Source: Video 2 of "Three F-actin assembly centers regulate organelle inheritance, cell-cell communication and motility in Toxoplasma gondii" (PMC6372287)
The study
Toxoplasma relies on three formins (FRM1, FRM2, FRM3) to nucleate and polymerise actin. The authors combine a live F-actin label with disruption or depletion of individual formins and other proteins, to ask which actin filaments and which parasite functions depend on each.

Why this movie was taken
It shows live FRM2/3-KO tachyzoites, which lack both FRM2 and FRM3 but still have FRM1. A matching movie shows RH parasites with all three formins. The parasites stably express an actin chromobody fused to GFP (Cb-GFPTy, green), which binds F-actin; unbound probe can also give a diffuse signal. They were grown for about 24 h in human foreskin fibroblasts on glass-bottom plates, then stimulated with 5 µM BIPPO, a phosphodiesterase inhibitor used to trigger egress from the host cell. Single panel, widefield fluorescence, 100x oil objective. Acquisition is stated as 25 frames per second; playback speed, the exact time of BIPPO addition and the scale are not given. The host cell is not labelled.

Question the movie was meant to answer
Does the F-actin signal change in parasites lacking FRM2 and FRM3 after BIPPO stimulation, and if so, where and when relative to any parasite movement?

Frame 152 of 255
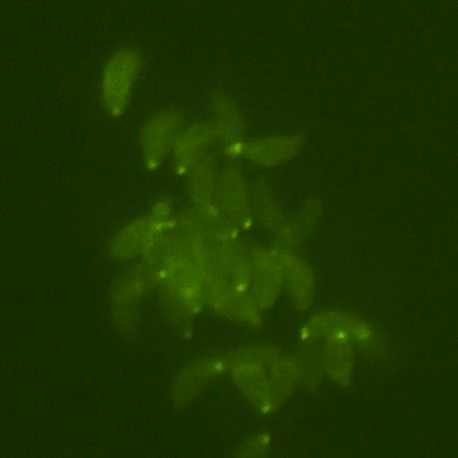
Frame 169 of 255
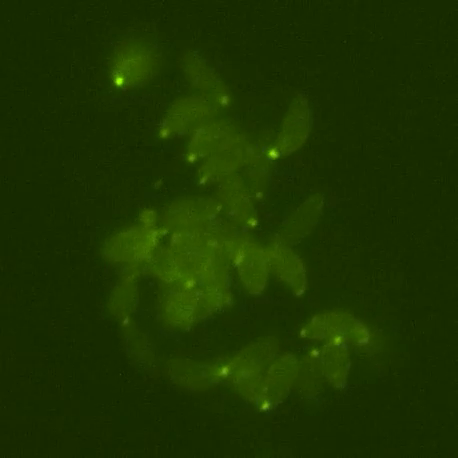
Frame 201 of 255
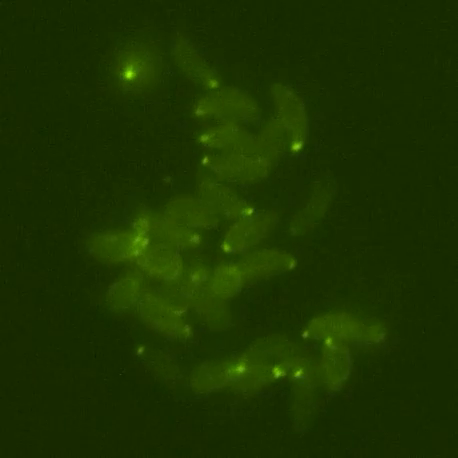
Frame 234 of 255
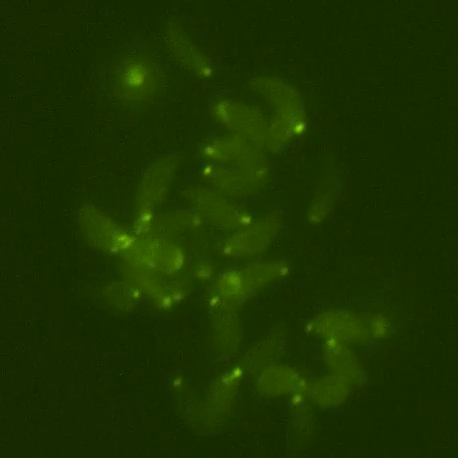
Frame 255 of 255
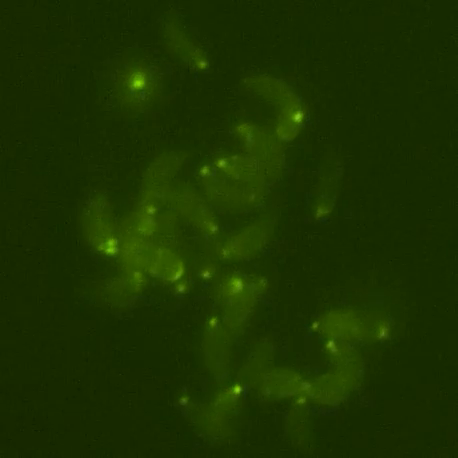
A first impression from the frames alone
A row parasite may carry a second, weak F-actin spot toward its front while its rear focus is strong. A faint compact spot sits most of a body length in front of this cell's bright rear focus. The two keep nearly the same separation for about 50 frames, even as the cell turns near the end, as expected if both belong to one parasite. The notes describe only rear accumulation. FRM1 is the remaining formin and is known to act apically, so this could be a visible apical source pool, or a filament patch near the nucleus or Golgi. An out-of-focus neighbour's rear focus travelling alongside is the main alternative.

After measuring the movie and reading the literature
A gliding parasite shows a spot at each end
In one of eleven scored Toxoplasma cells lacking two of the three actin-building formins, a weak spot of actin-probe signal stays near the end opposite the usual bright rear spot while the cell swings around, but whether it is actin at the cell's own front tip is untested.

Toxoplasma tachyzoites gather F-actin into a bright dot at the rear when stimulated to leave the host cell. In mutants lacking FRM2 and FRM3 only the apical formin FRM1 remains, so filaments should start at the front, yet the source paper marks only the rear in this movie. The first reader noticed a faint second spot toward the front of one cell.

What cannot be tested comes first. There is no apical marker, z information, volume probe or FRM1 depletion, so the spot's identity and cause stay open. The repeat test was negative: 1 of 11 scored cells here and no clear repeat in four other movies, one unscorable.

The spot itself is real. Its contrast reaches about 13 where empty background never exceeds 3.2, about a quarter of that cell's rear focus. It stays 53.8-55.8 px from the rear focus while the line between them swings about 27 degrees, nearly all in the last 25 or so frames. This is the steadiest of 43 spot pairs at similar spacing, but a pair at 1.09 px SD also turned, so rigidity alone does not settle ownership. In rotated coordinates the belly and one side of the far edge hold still; the edge straight ahead of the spot shifts from 62 to 68 px late, when neighbours overlap. The spot sits about 7-13 px inside it, nearer the tip than mid-body.

The obvious trap is a dim neighbour whose weak rear focus reaches the same place. The kymograph shows two ridges from about frame 192, meeting near 208-214; the spot then goes down with the row cell while a faint branch goes up. Against my reading, contrast rises from 9.3 to 13.1 during that crossing, so leftover material is possible, and the spot and rear focus brighten and dim together, as tilt or focus would give. Elsewhere two cells mimic one body with a spot at each end, but their separation shrinks from 102 to 55 px, so the test can expose a false pair. A faint cell stacked out of focus is not excluded.

I therefore keep the observation and only part of the interpretation: probably this cell's own front-end signal, perhaps apical F-actin. The paper does not mention it in the passages and figures read. An apical F-actin centre, with BIPPO shifting signal to the rear, was described with a similar probe in other strains. What is left as new is one cell in this genotype. Confocal stacks with an apical marker, counting two-spot cells with and without FRM1, would decide.

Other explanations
1. Rear focus of dim neighbour D, or material it left. For: D carries a similar weak focus (DoG 10-14.5) that is 20 px away by f189 and fading; contrast rises as D crosses. Against: two separate kymograph ridges from about f192 to 208; later the spot moves down while a faint branch moves up, as D's lower end does. 0.08.
2. Rear focus of another hidden or out-of-focus cell. For: many rear foci; unrelated pairs can be nearly rigid (SD 1.09 px). Against: a known two-cell lookalike changes separation from 102 to 55 px; mid-body brightness 20, inside the 9-26 range of other cells, gives no sign of a doubled body, though a faint cell (about 9) could hide. The second row cell as owner is disfavoured (separation SD 5.2 px). 0.17.
3. Diffuse probe seen through an up-tilted or overlapped tip. For: widefield; spot and rear focus rise and fall together. Against: small spot, steady length through the turn. Not testable without a volume marker. 0.20.
4. F-actin at nucleus or Golgi. Against: position near the edge, FRM2 absent. No marker. 0.10.
5. Other structure in the same cell. 0.05.
6. Noise, compression or saturation: excluded.

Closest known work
Nearest: PMC6893294 (Del Rosario 2019; opened, passages read). Cb-Emerald in extracellular Toxoplasma shows an apical-tip F-actin centre and a Golgi-region centre, flow to the rear, and BIPPO or ionophore shifting it to basal accumulation; the abstract reports an apical pool before invasion; ADF depletion gives accumulation at both poles. Same: apical plus basal signal, BIPPO. Differs: the passages read concern RH and myoA or adf mutants. What is left as new: only the genotype (FRM2 and FRM3 both absent) and a front spot coexisting with a strong rear focus in a live cell, n = 1.
PMC6372287 (source; opened): conoidal FRM1 and inferred apico-basal flux, no front spot in FRM2/3-KO.
PMC13518913 (opened, passages): basal F-actin relocation during induced egress; abstract: FRM1 anchored at the conoid, F-actin assembly there.
PMC6744512 (opened, passages): intracellular network, nothing on this.
PMC10412601 (abstract only): F-actin nucleates apically in Cryptosporidium.

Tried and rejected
Neighbour D as the whole explanation: two co-existing kymograph ridges; leftover material not excluded.
Second row cell as owner: separation SD 5.2 px.
Lower-right cell as a second example: broad patch, may be an end-on neighbour; excluded from both sides of the count.
U-shaped body with a spot at each end: separation collapses, two cells.
Video 1 right-hand cell with two bright zones: out of focus and deforming.
Rigidity before f228: not used, both spots nearly still.
Trace before f192: too faint to assign.
Corrected from the first draft: the gap to the far edge is 7-13 px, not 6-12, and grows late.

